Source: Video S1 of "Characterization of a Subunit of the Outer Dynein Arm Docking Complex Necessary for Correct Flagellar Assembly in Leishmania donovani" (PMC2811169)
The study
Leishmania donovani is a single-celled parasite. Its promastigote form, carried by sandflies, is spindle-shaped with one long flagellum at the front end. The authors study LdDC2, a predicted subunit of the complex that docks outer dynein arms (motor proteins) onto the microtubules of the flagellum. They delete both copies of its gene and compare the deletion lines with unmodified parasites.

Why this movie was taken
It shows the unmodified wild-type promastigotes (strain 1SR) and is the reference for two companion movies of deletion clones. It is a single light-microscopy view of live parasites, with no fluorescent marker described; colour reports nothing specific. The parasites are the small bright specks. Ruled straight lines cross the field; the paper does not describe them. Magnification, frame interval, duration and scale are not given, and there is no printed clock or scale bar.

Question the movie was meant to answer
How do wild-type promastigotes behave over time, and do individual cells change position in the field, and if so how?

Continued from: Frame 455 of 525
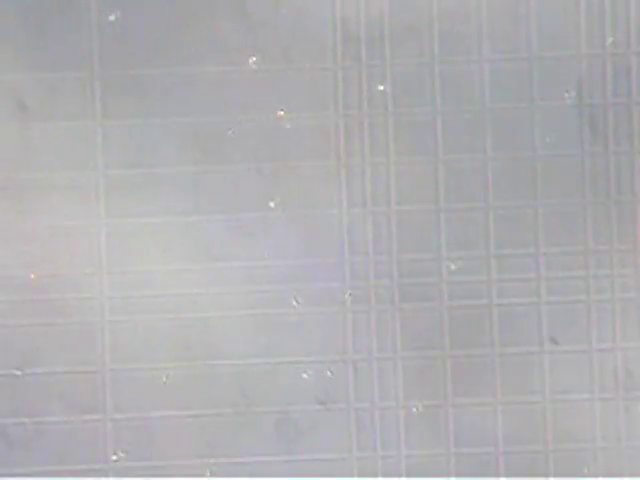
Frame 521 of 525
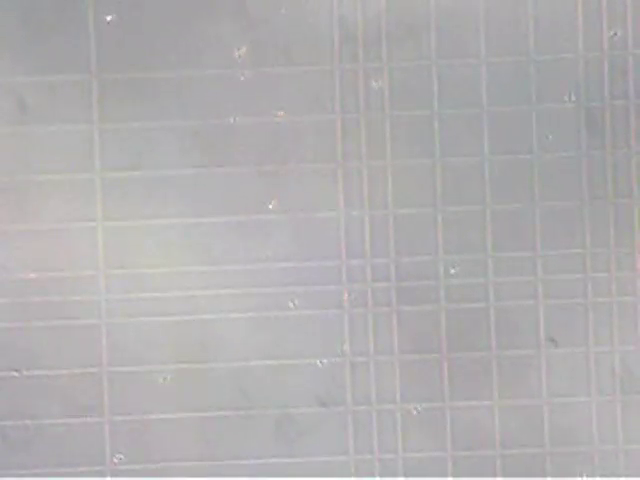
The promastigotes keep swimming on their own courses, and two close encounters end without capture. The climber slips past the bright stationary cell and continues up and left, about six body lengths in all, with no lasting stop. Its flagellum evidently keeps beating, and the two cells either did not touch or did not stick. The climber ends just below an upper cell that itself creeps up and left by about one body length.

The pair that was closing left of the central lines merges into one or two touching spots, then separates, with one cell moving on right and upward to a vertical line. The right-moving swimmer probably crossed its neighbour, perhaps at another depth, but their identities are uncertain while they overlap. This supports chance crossing over attraction.

The lower-left cell still stays beside its neighbour, so brief sticking remains possible there. Most others hardly move. The wild-type sample therefore combines persistent, steerable swimming with many near-stationary cells, whose cause remains unclear.

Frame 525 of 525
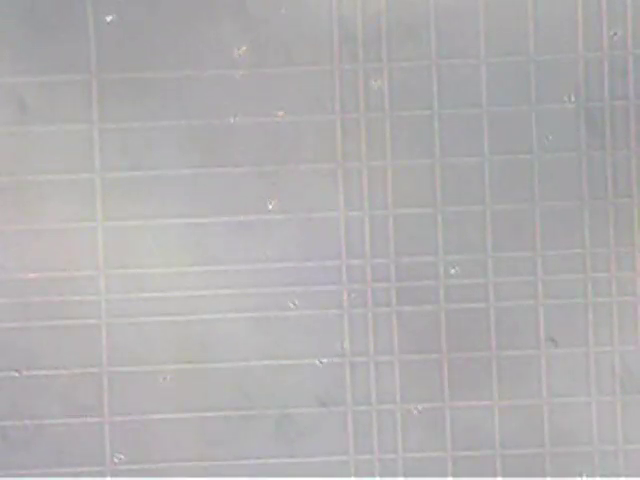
The promastigotes show no clear new run, turn or stop in these last four frame steps, so the movie ends with flagellar drive apparently unchanged. The climber edges up and slightly left toward the upper cell by a fraction of a body length, continuing its earlier course. Its image pales, but so do cells that never moved, while the ruled lines sharpen; the focus is shifting toward the ruled surface, so the fading says nothing about this cell and suggests that many parasites lie off that surface. The swimmer at the central vertical line barely rises, and the remaining shifts are no larger than jitter.

Over the whole movie, individual wild-type cells do change position, by independent, often long runs that weave, curve and occasionally hook, with one swimmer pausing before its sharpest turns, while others scarcely travel. That pattern points to self-propulsion, not flow. It fits working outer-arm dynein, but only the deletion lines can show how much LdDC2 contributes; without a frame interval or scale, and with flagella unresolved, neither swimming speed nor waveform can be measured here.

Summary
Wild-type promastigotes swim with one front flagellum. In related work, dynein arms slide its outer doublets to make bending waves; tip-to-base waves pull the cell forward, and an asymmetric base-to-tip beat rotates it (PMC7595685). The docking complex anchors the outer arms, and here LdDC2, its predicted subunit, is intact.

With no clock, times are frame numbers. Small opposed shifts at frame 3 had become three clear runs and a probable fourth by frame 15. One cell swam up on a steady, weaving course and reached the top by frame 223. Another hooked left by frame 73, paused, turned down by 171, crossed the left-hand vertical line and curved up by 299, arched down by 395, paused again and left the view by about 441. The climber rose from the lower edge (frame 109), then curved left from about 335 until the end. A lower-left cell ran right and down almost throughout. About a dozen cells travelled; others crept or stayed put. Changes in sharpness mix depth, tilt, compression and, at the end, focus. Flagella were never resolved, so the link from dynein to these paths is inferred.

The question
Individual wild-type cells do change position. Some swim many body lengths, weaving, curving or hooking; others creep, and several remain fixed. Frames 15, 73, 109 and 171 show the early runs, 299 and 395 the turning, and 455 to 521 the climber passing a stationary neighbour. Different headings beside fixed cells rule out flow as the main cause, and the long persistent paths rule out Brownian motion, so self-propulsion is the best explanation.

The companion movies support this: in the same number of frames, no cell of the first deletion clone makes a long run and only one clearly does in the second. In L. mexicana, loss of the docking protein dDC2 leaves a ciliary beat but no forward-swimming flagellar beat (PMC6615630). True speed, waveform and the fraction motile still cannot be measured here.

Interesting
First, the fast swimmers weave regularly, the upward one about every 15 frames and slower ones about every 20 to 30, by a quarter to half a body length. Fixed cells do not. This fits helical swimming, known in the non-infective promastigotes of L. mexicana (PMC8238501). The weave is clear; the helix is an inference from a flat view. Three-dimensional tracking would test it.

Second, one swimmer turns in two ways. It curves smoothly at running speed (around frames 45, 270 and 375), but slows or nearly halts before sharper turns (around 80, 155, 298 and 405). Smooth curves may come from a slightly asymmetric beat, and pauses from spells of base-to-tip beating. The pattern is clear in one cell; the mechanism is a guess. High-speed flagellar imaging would test it.

Third, motility is uneven. Long-distance swimmers, steady creepers such as the far-upper-right cell (frames 1 to 525), and fixed specks share one field. This could reflect growth stage, attachment or cell health; some specks may be debris. I am confident of the spread, not its cause. Viability dye and nonstick glass would separate these. A lower-left swimmer that ran along a ruled line near frame 329 soon left it, so guidance by etched edges has little support.

